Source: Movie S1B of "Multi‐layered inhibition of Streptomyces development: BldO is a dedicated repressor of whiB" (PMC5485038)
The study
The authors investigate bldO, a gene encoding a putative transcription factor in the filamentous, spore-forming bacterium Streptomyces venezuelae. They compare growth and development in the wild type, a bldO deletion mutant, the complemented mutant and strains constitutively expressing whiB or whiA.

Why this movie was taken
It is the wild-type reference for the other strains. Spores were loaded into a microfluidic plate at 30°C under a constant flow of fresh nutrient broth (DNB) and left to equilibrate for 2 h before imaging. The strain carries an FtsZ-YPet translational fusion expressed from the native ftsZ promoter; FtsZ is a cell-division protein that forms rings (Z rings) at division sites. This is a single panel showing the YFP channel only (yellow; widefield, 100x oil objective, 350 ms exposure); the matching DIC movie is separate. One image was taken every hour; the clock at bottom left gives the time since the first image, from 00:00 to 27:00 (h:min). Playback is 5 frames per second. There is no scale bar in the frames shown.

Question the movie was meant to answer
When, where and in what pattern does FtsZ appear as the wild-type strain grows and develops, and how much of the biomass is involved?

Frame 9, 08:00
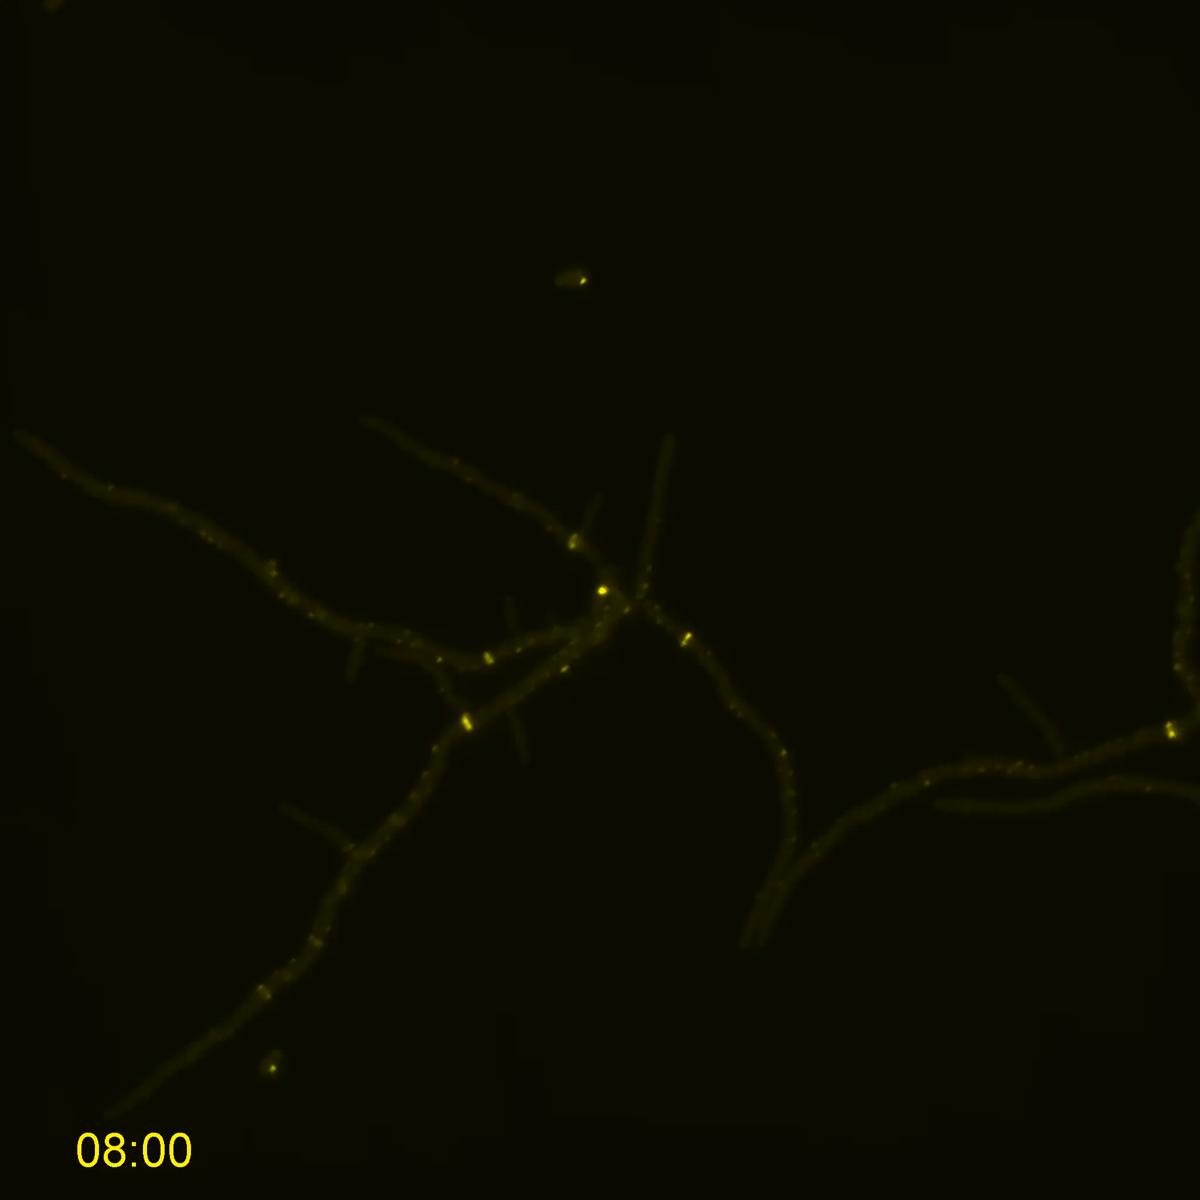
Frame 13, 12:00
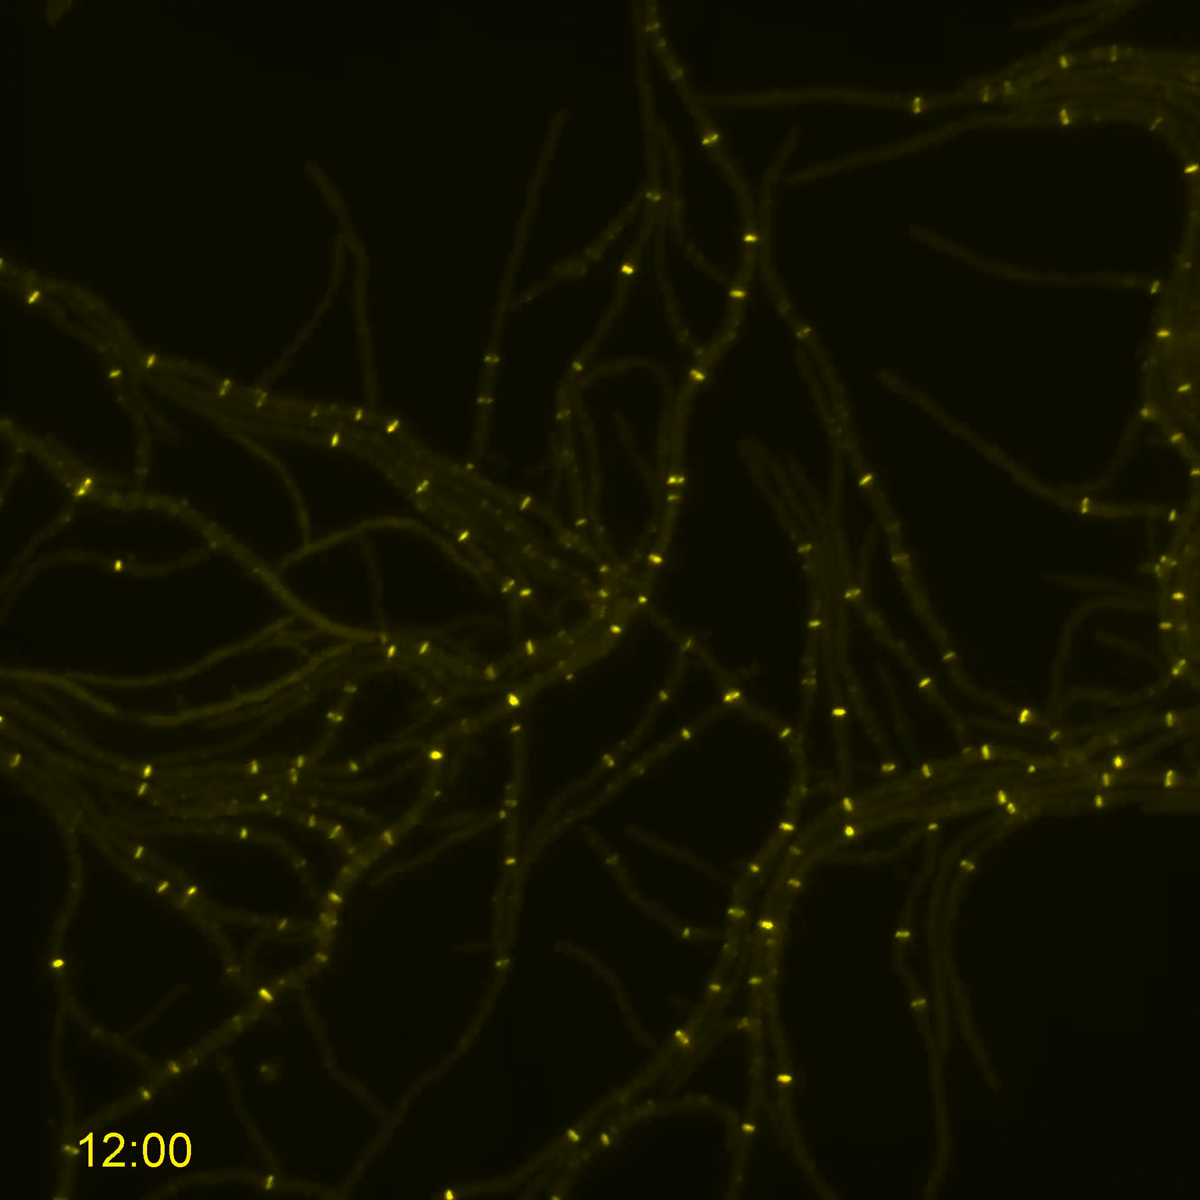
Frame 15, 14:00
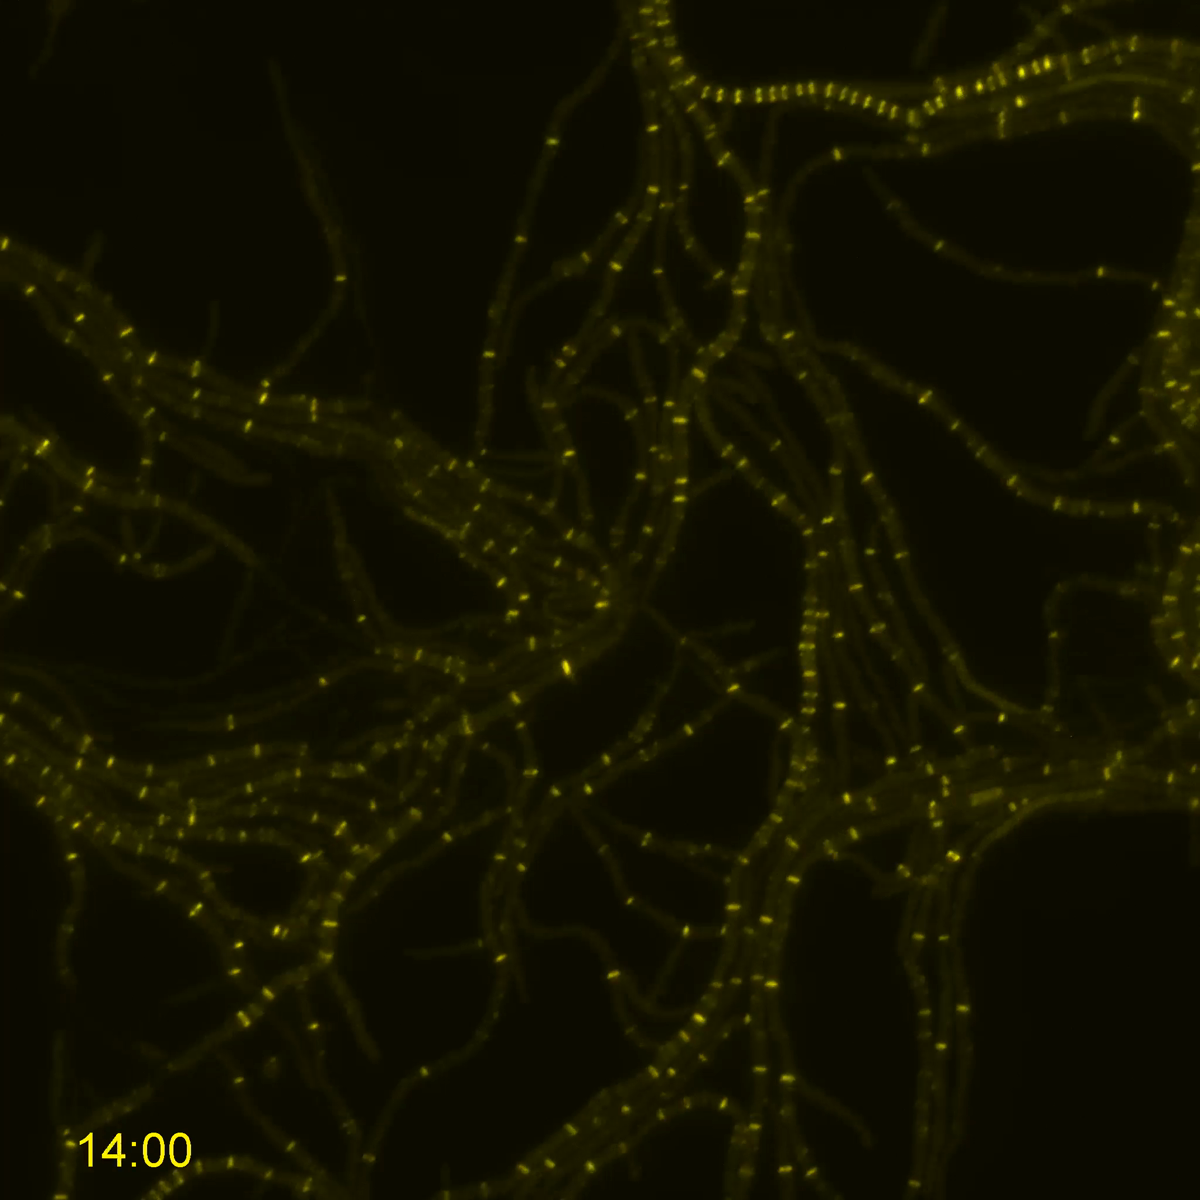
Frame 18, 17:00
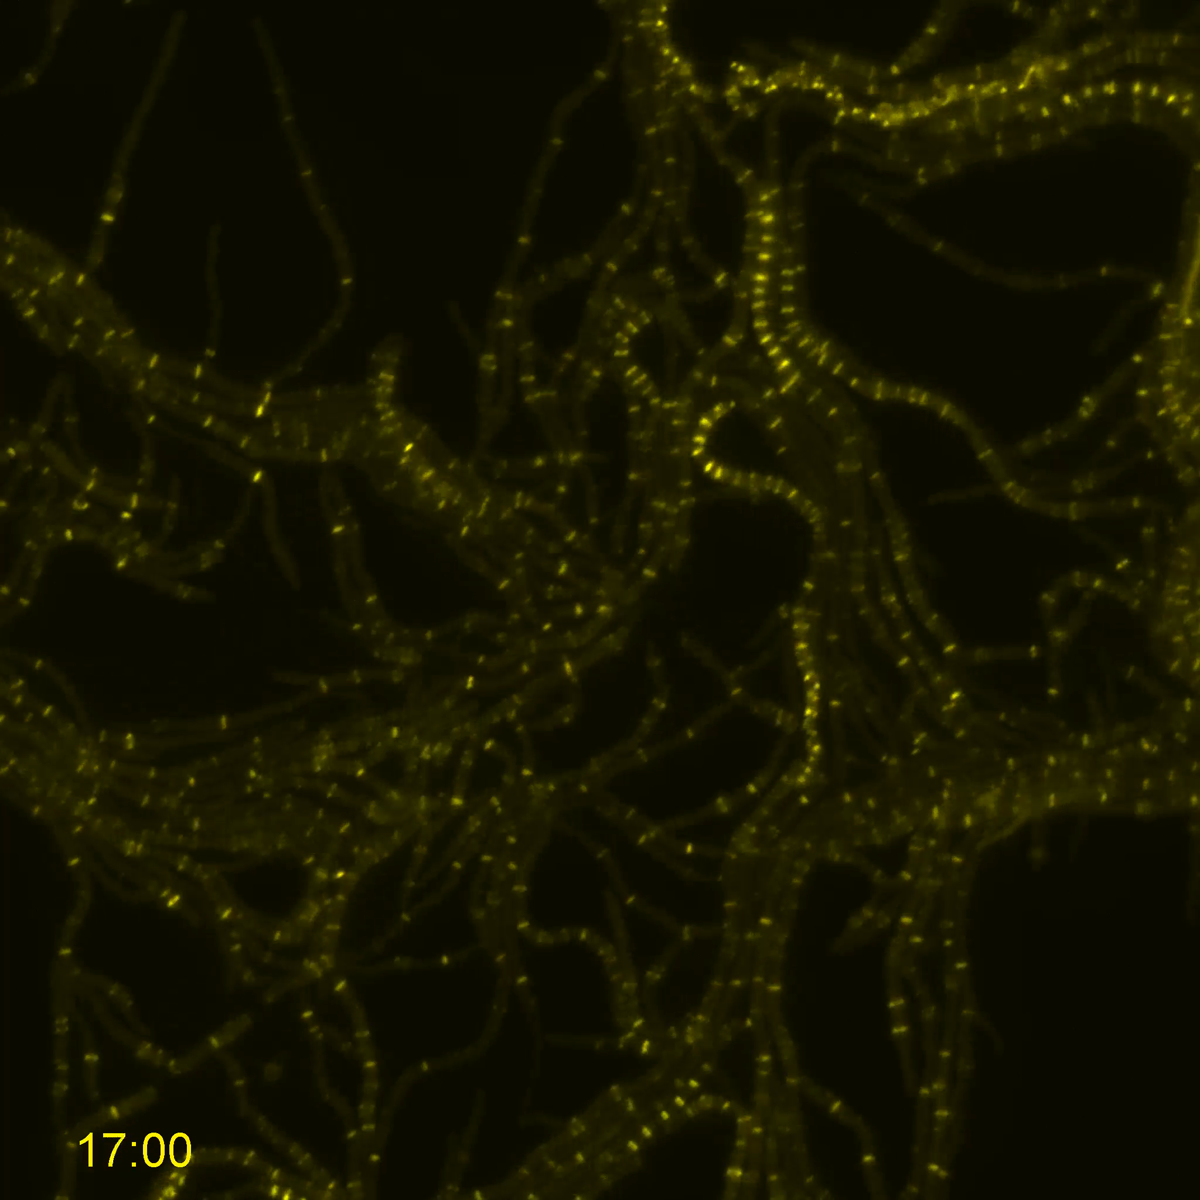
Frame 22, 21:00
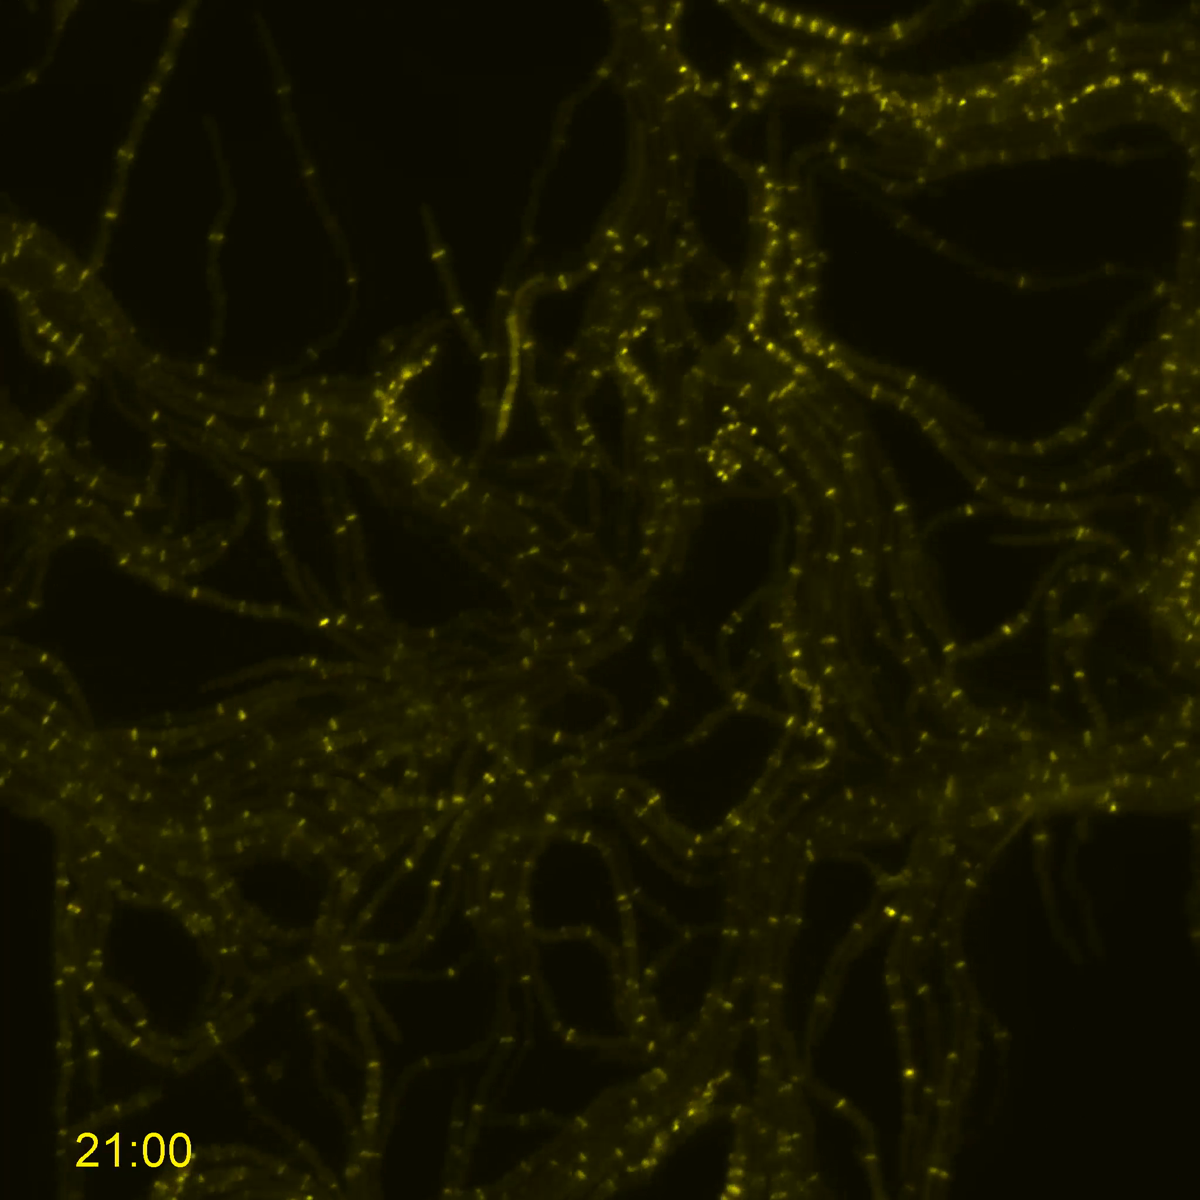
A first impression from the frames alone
Old central hyphae swap rings for an even glow, and one stretch empties with a sharp edge. Seen: several hyphae left of the centre glow evenly at 12:00, partly still at 13:00, and are much dimmer by 14:00. The notes record a sharp edge against a labelled stretch, with the cell body still visible in DIC. Established: Streptomyces hyphae are divided by cross-walls and cross-membranes, and death of older hyphae has been described in the genus. Inference: a compartment sealed by a cross-wall lost or degraded its FtsZ while its neighbour stayed intact. This could be compartment-level death limiting damage, or regulated FtsZ proteolysis.

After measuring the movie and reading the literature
One walled-off hyphal segment goes dark, then its neighbour
In a growing Streptomyces network, one branched segment loses its division rings, glows evenly for an hour or two and then goes dark up to the place where an earlier division ring stood, and the next segment goes dark about an hour later.

What cannot be settled comes first: no membrane dye, viability dye or second protein was imaged in these hyphae, so a septum at the edge and death are inferred.

Between 11 and 12 h, one branched segment of the leftward trunk (C) changes as a unit. The two Z rings at its ends vanish and it glows evenly and more brightly. In that hour its DIC width falls from 14.0 to 12.5 px while both neighbours widen, and its integrated signal rises 47% against 13-20% next door. By 14 h it is nearly dark (25.5 to 4.1), up to the site of a former ring. It stays visible in DIC; contrast is still good at 14 h and fades by 17 h.

Focus and bleaching do not explain this: neighbours stay sharp and the rest of the mycelium brightens. The patch is 11,332 connected pixels, nine times the next largest in that interval. The first reader's 'old hyphae' needs correcting: most of C's area was grown after 10 h. The trunk is old, but young branches go with it, so the unit is the compartment.

The next stretch outward, B, becomes even at 14 h and dark at 15 h, again up to a ring site. Its narrowing is no evidence, because intact A narrows too, and its outer ring was still present at 14 h. A separate young branch brightens and is dark an hour later. In the complemented strain, at 20 min per frame, a ring-bearing hypha becomes even and brighter within one frame (variation 0.69 to 0.13; 24 to 33), then fades to 22 over about 100 min above a background of about 14. That is 3 clear events and 1 partial one, with ring loss first in 2 of the 4 and 2 of 2 located edges beside ring sites.

The best reading is death or lysis confined by cross-walls. FtsZ-specific proteolysis remains possible, the more so because C keeps its DIC contrast when the signal goes. C's ring loss could also be ordinary disassembly after a cross-wall is finished.

The source paper does not mention it in the passages searched, and Figure 3A skips these hours. Contained lysis in wild-type S. venezuelae is published (PMC5680176). What is left is the FtsZ time course and one neighbour that followed. My searches returned no report of either, but covered open titles and abstracts only. I score it as a new case of a known kind; spread across a cross-wall rests on one pair.

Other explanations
Regulated FtsZ proteolysis in a living compartment (about 13%). For: only FtsZ is labelled, and C kept good DIC contrast at 14 h when its signal was nearly gone. Against: narrowing of C at 12 h, later DIC fading, the border branch stopping, and a rise in signal before the fall.

Normal ring disassembly after a cross-wall is finished could explain the loss of C's two end rings without any collapse (about 30% for this part alone). Against: both went in the same hour, with brightening and narrowing, while the ring at 50 px stayed. It does not explain the darkening.

Focus or stage shift (under 2%). Against: DIC and neighbouring rings stay sharp, and loss stops at ring sites.

Bleaching (under 2%). Against: the rest of the mycelium brightens.

Autofluorescence of dying cells as the glow (about 5%, glow only). S5B is faint (99th percentile at most 20.5 on about 10), but exposure was shorter and display scaling is unknown.

Frames 9 and 10 are nearly identical, before the event and without effect on it.

Phage or contractile-injection-system lysis as trigger: not testable here.

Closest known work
Nearest, opened: PMC5680176. In wild-type S. venezuelae in microfluidics, lytic events were always limited to small compartments, a cross-wall stopped the spread and the neighbour kept growing; ftsZ mutants lysed as a whole. Same organism and containment. It used membrane dye and phase contrast. What is left as new: the FtsZ time course (ring loss and brightening 1-2 h before darkening, in 2 of 4 events) and one neighbour that followed.

PMC8748795 (opened): sepX mutants without cross-walls lyse often; wild-type FtsZ-YPet time-lapse. The passages read do not describe ring loss before lysis.

PMC10066040 (opened): S. coelicolor ghost hyphae and sfGFP loss as a sign of death, with contractile injection systems promoting it under stress; a possible trigger. No FtsZ time course in the passages read.

Abstract or opening only: PMC4990651 and PMC4909990 (cross-membranes), PMC10020575 (developmental death), PMC1249576 (death during development).

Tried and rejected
Loss detector on S3B and S4B: no patch as large as C. It missed the S3B case seen by eye in a crowded background, so its negatives are weak. The S4B hit near (1055,408) was a hypha shifting sideways.

In S1B, a candidate at (880-1010, 280-480) was a normal hypha gaining rings, and one near (960,690) glowed and faded but was too crowded to call. Other small flagged patches and later losses were not inspected one by one, so 3 is not a rate.

DIC narrowing was not measured in S3 or in the young branch; by eye nothing obvious in S3. Narrowing of B was rejected as evidence because A narrows too. YFP narrowing of C (17.0 to 13.5 px) was not used, since FtsZ leaving the membrane could cause it. Tip growth was not tracked across all branches of C.

